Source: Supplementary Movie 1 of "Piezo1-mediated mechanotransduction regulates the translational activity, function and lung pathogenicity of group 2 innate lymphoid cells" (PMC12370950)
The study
The authors ask whether ILC2s, immune cells resident in the lung, sense mechanical force through Piezo1, and whether this affects their function. They use cultured mouse and human ILC2s, and mice lacking Piezo1 in these cells.

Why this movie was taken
It is part of the basic test of Piezo1 function. Cultured mouse lung ILC2s on poly-L-lysine are loaded with CAL-520 AM, a dye that fluoresces more when intracellular calcium rises. Pseudocolour shows intensity from 0 (purple/blue) to 4095 (red). The supplement lists this movie as 5 µM Yoda1, a Piezo1 agonist, without the calcium chelator BAPTA; a companion movie has BAPTA. However, the printed label reads "Yoda1 (0 µM) w/o BAPTA", so the dose is uncertain. Single panel, confocal, about 1 frame per second according to the methods, 121 frames; no clock is printed and the time of any addition is not marked. Scale bar 100 µm.

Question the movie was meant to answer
Does the calcium signal in these cells change during the recording, and if so when and in which cells?

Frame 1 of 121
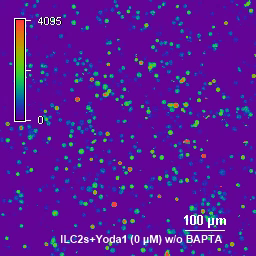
These are group 2 innate lymphoid cells from mouse lung, small round lymphocytes held on poly-L-lysine, which lets us watch individual cells' calcium without the stretch and flow of breathing tissue. In other cells, Piezo1 is a trimeric plasma-membrane channel that opens when membrane tension flattens its curved blades, letting calcium and other cations in; Yoda1 favours the open state without an applied force. Resting cytosolic calcium is around 100 nM against millimolar levels outside, so even brief opening should raise CAL-520 fluorescence, until pumps and stores clear the load. In lymphocytes, sustained calcium can drive NFAT and cytokine transcription, which is why the channel might matter to ILC2 function.

At this first frame the population is uneven: most cells give low to middling CAL-520 signal, while a scattered minority sits near the top of the scale, with neighbours often differing widely. The bright cells may have high calcium from spontaneous activity, handling stress or membrane damage, but CAL-520 is not ratiometric, so dye loading, cell thickness and focus could also explain the spread. One frame therefore gives a starting distribution, and not necessarily an untreated one, given the conflicting dose. The test is whether each cell departs from its own starting level.

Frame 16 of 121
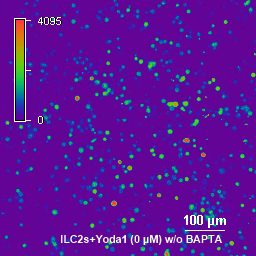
The ILC2s hold their calcium steady for about the first 13 seconds: each cell stays near its own starting CAL-520 level, with no clear spikes or waves passing between neighbours. That weakens spontaneous flickering as the source of the bright minority, leaving sustained high calcium, damage or uneven dye loading.

Between frames 13 and 16, nearly every cell dims together, bright and faint alike, typically to about half its signal, while the whole population shifts by about 4 µm. A true calcium fall would need pumps such as PMCA and SERCA to clear the ion in hundreds of separate cells in step, and a Piezo1 agonist should push the signal the other way. The shared shift instead suggests a change of focus or stage position, perhaps from adding solution, though no addition is marked. A loss of signal this large could also hide a modest calcium rise, so the absence of a visible shear-evoked response says little here. Later responses should be judged against the cells' levels before the dimming, in the same focus and position.

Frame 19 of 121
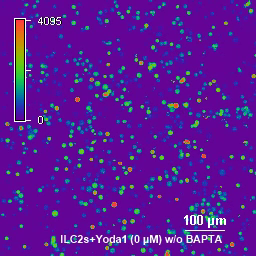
Some ILC2s have probably begun to raise their calcium by now, although most of the jump in CAL-520 signal is optical. The signal holds, dips slightly more at frame 18, then rises by frame 19, within about one second and in cells far apart. The population returns to the position it held before the dimming and outlines sharpen again, so recovered focus explains why most cells come back to within about 10% of their earlier levels.

A minority overshoots that earlier level, however. Roughly 30 of about 400 measured cells stand clearly above it, some at about double, while others, including touching neighbours, simply recover. The cells at the top of the scale are nearly all ones that were there before. Because position and sharpness match the earlier frames, cell height or focus no longer explains the overshoot well, and calcium entry is the likelier reading. It probably began during the disturbance, when dimming would have hidden it.

Piezo1 opened by agonist, or by flow during an addition, could start such entry. A continued climb in this steady focus would confirm it.

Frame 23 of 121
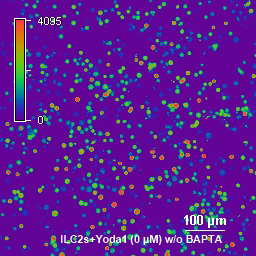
The ILC2s are now raising their cytosolic calcium: CAL-520 signal climbs over about four seconds in many separate cells while their positions and focus stay steady, so refocusing cannot explain it. Onset is staggered. One nearly dark cell starts to brighten around frames 20 to 21 and reaches mid-scale by 23, and some dim cells already rising at frame 19 are now near the top, while other cells climb steadily from middling levels and some neighbours hardly change. Responders are scattered, without a wave passing from cell to cell, so each cell probably responds on its own.

Agonist reaching the cells and opening Piezo1 would fit, with uneven channel number, membrane tension or calcium clearance setting each cell's timing. In the same paper's movies, ILC2s labelled 0 µM Yoda1 stay flat as a population and those labelled 1, 5 or 25 µM rise, so this climb looks like an agonist response and the printed 0 µM is probably a labelling error. Flow from an addition, or store release followed by Orai entry, could still contribute. Almost no responder falls back yet, so influx or release still outpaces clearance. Cells at the scale's ceiling may hide further rises.

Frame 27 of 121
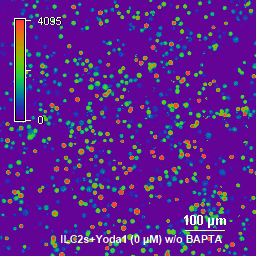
The ILC2s keep accumulating calcium, and more cells join the response. Over these four seconds, many cells that began at middling CAL-520 levels climb in small successive steps, and several reach the top of the scale while their positions and focus hold. Almost none clearly fall back, so these look like ramps towards a raised level rather than brief spikes. Calcium entry, or store release, is therefore still outrunning PMCA and SERCA clearance.

In other cells Piezo1 inactivates quickly after a force step, whereas Yoda1 slows that closure (PMC4456433), so a sustained climb would fit agonist-opened channels. In Piezo1-transfected HEK cells the Yoda1 signal depended largely on external calcium and survived store depletion (same source), which favours entry. Store release followed by Orai entry could still look similar in ILC2s.

Many of the faintest cells are also climbing, though their absolute gain is small, and others, including some large diffuse ones, hardly change. The flat ones may lack responsive channels, but poor dye loading, dye leakage from damaged cells or a position out of focus would also shrink their gain, so I would not yet call them non-responders.

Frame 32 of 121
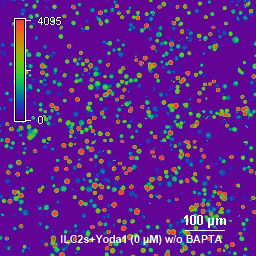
The ILC2s continue to gain calcium, and the response keeps spreading. Several large cells that were at middling to high CAL-520 levels reach the top of the scale, as do parts of a tight cluster. More faint, broad cells climb to low-middling levels, so a dim starting signal does not by itself mark a non-responder. Other faint cells stay flat in the same steady focus, so they may lack responsive channels or hold little working dye.

The climb remains gradual and scattered, with almost no cell clearly falling back about 13 seconds after the frame 19 step. A brief flow-evoked Piezo1 opening would probably be decaying by now, so persistent entry seems likelier, through agonist-held Piezo1 or store-operated Orai channels, though slow store release could still contribute. With more cells clipped at the ceiling, a plateau there cannot be read as calcium levelling off.

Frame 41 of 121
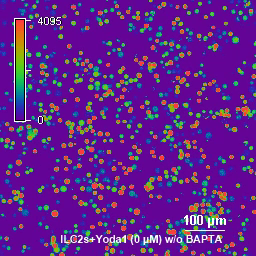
The ILC2s are still gaining calcium, but more slowly: the mean climb of the responders drops to less than half its pace over the previous five seconds. Most cells below the top of the CAL-520 scale still creep upward over these nine seconds. About half of all responders gain appreciably and some reach the ceiling in small steps, next to neighbours that barely move. Several broad, faint cells also edge up, while others stay flat, so the late recruits continue to come from the dim group too.

A few cells lose some signal, but there is no general recovery about 22 seconds after the frame 19 step. In the unclipped cells, entry or release is therefore being met by rising clearance, as calcium activates PMCA and SERCA, but the two are not yet in balance. Such a prolonged, flattening rise would suit Piezo1 held open by agonist or store-operated Orai entry better than a single brief flow pulse. Part of the apparent slowing is simply that more cells sit at the ceiling, where further gains cannot show.

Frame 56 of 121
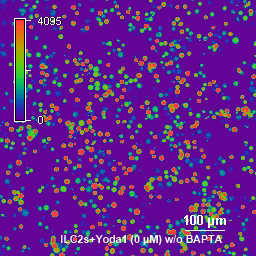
The ILC2 population has now largely settled at a raised calcium level, with its mean CAL-520 signal peaking near frames 47 to 50 and scattered cells still changing in both directions. Most responders keep the signal they had reached, and there is no general recovery about 37 seconds after the frame 19 step. In the unclipped cells this suggests that PMCA and SERCA clearance is, on average, matched by continuing entry or release.

A few late climbers remain: two or three touching cells rise from middling to near-top signal by about frame 49 and then hold, as does one cell in a tight clump, while adjacent cells barely move. A few broad, fainter cells gain more slowly, and about as many cells are now losing signal as gaining it. The balance point therefore probably differs from cell to cell, through channel number, pump capacity or store content.

Persistence argues further against one brief flow pulse, but it cannot separate agonist-held Piezo1 from Orai entry.

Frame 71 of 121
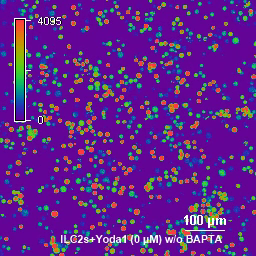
The ILC2 population has passed its peak, and calcium is starting to come down in many cells. Most cells at the top of the CAL-520 scale stay there, but about two thirds of the responders below the ceiling lose signal gradually, and the mean rise has shrunk by about 7% some 52 seconds after the frame 19 step. Most cells remain well above their starting levels, and there is no new wave of recruitment.

A few broad, faint cells, including one well apart from the clusters, still gain slowly. Opposite changes in steady focus suggest that each cell keeps its own balance. In the decliners, calmodulin-stimulated PMCA may be gaining on influx, or channels may be closing. Bleaching or dye loss could produce a small fall too, but cells of similar brightness in the paper's flat movies, 0 µM Yoda1 and 5 µM with BAPTA, lose little, so a real fall in calcium is likelier if illumination was the same. Clipped cells could be declining unseen. The slow gainers may have weak entry, or a leaky membrane; this movie cannot tell which.

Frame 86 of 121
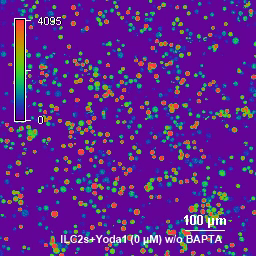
The ILC2s are slowly lowering their calcium, though most stay well above the pre-rise level about 67 seconds after the frame 19 step. About three quarters of the responders below the ceiling lose CAL-520 signal over these 15 seconds, including one large isolated cell and members of loose groups, and some cells leave the ceiling. The responders have given up roughly a sixth of their mean rise, without an abrupt drop or clear recruitment.

The gradual fall in separate cells, while positions and focus hold, suggests that PMCA and SERCA are gaining on entry. Channels may be closing, calcium feedback may limit Orai, or the cells may be depolarising, which weakens the pull on calcium; in macrophages Yoda1 can add to this by blocking the potassium channel Kv1.3 (PMC13688990). Bleaching or leakage should be smaller contributors, since the flat control movies fade little. This is therefore early, partial recovery, with continuing entry keeping it slow; the movie alone does not identify Piezo1 as the route.

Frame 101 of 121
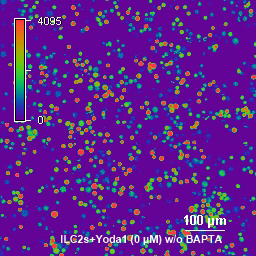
The ILC2s are still above their starting calcium in most cells about 82 seconds after the frame 19 step, but the decline is now widespread. The responders have lost about a quarter of their mean rise, and those that never reached the ceiling have typically lost nearly half of their own. Several clumps dim, and more cells slip below the ceiling, so some of the apparent plateau at the top was indeed clipping. Large, strongly saturated cells stay at the ceiling, where a similar loss would be hidden. The falls are gradual, and I see no general recruitment.

The loss is uneven: some cells still sit near their peak, many have fallen by half, and a few are almost back to their pre-rise level. That spread fits each cell's own balance of PMCA and SERCA clearance against a weakening influx. Focus drift is unlikely, since positions barely move and outlines stay sharp, and bleaching should be minor, as cells of similar brightness in the paper's flat movies hold most of their signal. Entry probably continues in the cells that remain high, its route unresolved.

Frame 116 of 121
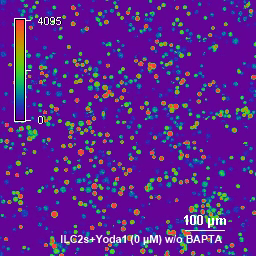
The ILC2s end this interval with calcium still raised in most responders, about 97 seconds after the frame 19 step, but the decline continues. The mean rise is now down by more than a third, and responders that never reached the ceiling have typically lost more than half of theirs. More cells slip from the top of the CAL-520 scale, including part of one bright clump, while the largest saturated cells stay there. I see no clear recruitment.

The slowness of the recovery suggests that entry still offsets much of PMCA and SERCA clearance. The dye may understate the fall: CAL-520 binds calcium with a dissociation constant near 320 nM, so at micromolar levels it is nearly full and responds weakly. Bleaching or leakage alone should not produce a loss this large, because the paper's flat movies fade far less.

The movie therefore shows a staggered rise, beginning by frame 19 in some cells and reaching nearly nine in ten measured cells, then a peak near frame 50 and a slow, uneven decline. The flat 0 µM and BAPTA movies support an agonist-driven calcium signal rather than an effect of imaging. Agonist-held Piezo1 fits, but Piezo1-deficient cells under the same agonist are needed to test the channel.

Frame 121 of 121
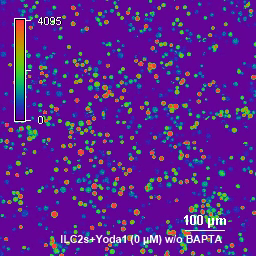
The ILC2s show no clear change over these last five seconds: most cells hold their CAL-520 signal to within frame-to-frame flicker, with no new wave of responders. The slow decline is hard to detect over so short a stretch, so this neither supports nor weakens gradual clearance.

Recording stops with calcium still raised in most responders, about 102 seconds after the frame 19 step, but partly recovered. Roughly half of the responders have lost more than half of their rise, about one in ten are nearly back to their starting level, and many cells at or near the ceiling have hardly fallen. Continuing entry probably still slows PMCA and SERCA in the cells that remain high. Faint cells beside bright ones persist to the end, so the response stays uneven, whether through channel number, calcium handling or dye loading. The printed 0 µM is hard to reconcile with this rise, because the paper's own 0 µM movie stays flat; an agonist response is likelier. The movie establishes a prolonged but declining calcium response, not Piezo1 as its cause.

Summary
Lung ILC2s normally keep cytosolic calcium near 100 nM by pumping it out (PMCA) or into stores (SERCA). In other cells, Piezo1 opens under membrane tension or with Yoda1 and admits calcium, which CAL-520 would report here. At about 1 frame per second, these cells held uneven but steady levels for the first 13 s. Between frames 13 and 18 the whole population dimmed to about half and shifted by about 4 µm, and at frame 19 it returned to its earlier position and focus, so this was largely optical. Some cells already stood above their earlier level at frame 19. From frame 19 to 23, calcium rose in many separate cells, with staggered onsets and no wave between neighbours. The rise spread and slowed through frame 41 (about 40 s), many cells reaching the scale's ceiling, and the mean peaked near frames 47 to 50. After about frame 56 a slow decline set in. By the end (about 120 s) the responders had lost more than a third of their mean rise, and those that never reached the ceiling typically more than half, though most were still above their starting levels. Clearance is probably slowly overtaking a weakening entry. Bleaching should contribute little, because the paper's flat movies, 0 µM Yoda1 and 5 µM with BAPTA, fade far less at similar brightness.

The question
The movie answers clearly that calcium signal changes, and mostly when and in which cells. Frames 1 and 13 give the starting levels, frame 19 shows the first cells above them, frame 23 shows the rise clear, frame 41 shows it widespread, and frames 86 and 121 show it partly lost. The earliest onset is hidden by the disturbance at frames 13 to 18. Nearly nine in ten measured cells respond, scattered across the field and including initially dim and middling cells; a few barely change. Saturated cells cannot be scored, and faint cells may simply be poorly loaded. The printed 0 µM is probably a labelling error: the paper's 0 µM movie stays flat, while its 1, 5 and 25 µM movies rise and then decline as this one does. Yoda1 is therefore the likely trigger, and the flat BAPTA companion fits a calcium signal, but neither shows that Piezo1 is the route.

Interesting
First, touching ILC2s often respond differently, with staggered onsets. Channel number, membrane tension or calcium handling could set each cell's threshold. I am confident of the unevenness, less so of its cause. Ratiometric calcium imaging followed by Piezo1 staining of the same cells would test it.

Second, most responders ramp to a peak without obvious oscillations and then recover slowly and unequally: about one in ten are nearly back to their starting level by the end, while others have hardly fallen. A prolonged rise could favour NFAT activation in the cells that stay high. I am fairly confident for unclipped cells, but clipping and dye saturation could hide fluctuations and understate the fall. A lower-affinity dye at lower gain, with external calcium removal or Orai block during the decline, would show what maintains it; NFAT imaging would test the consequence.

Third, some broad, faint cells gain slowly; one isolated example rises after frame 41 while many responders hold or decline. They could be activated blasts, another cell type, or cells with leaky membranes. I am moderately sure of the late rise and unsure of identity. Viability dye and ILC2 markers on the same cells would separate these.

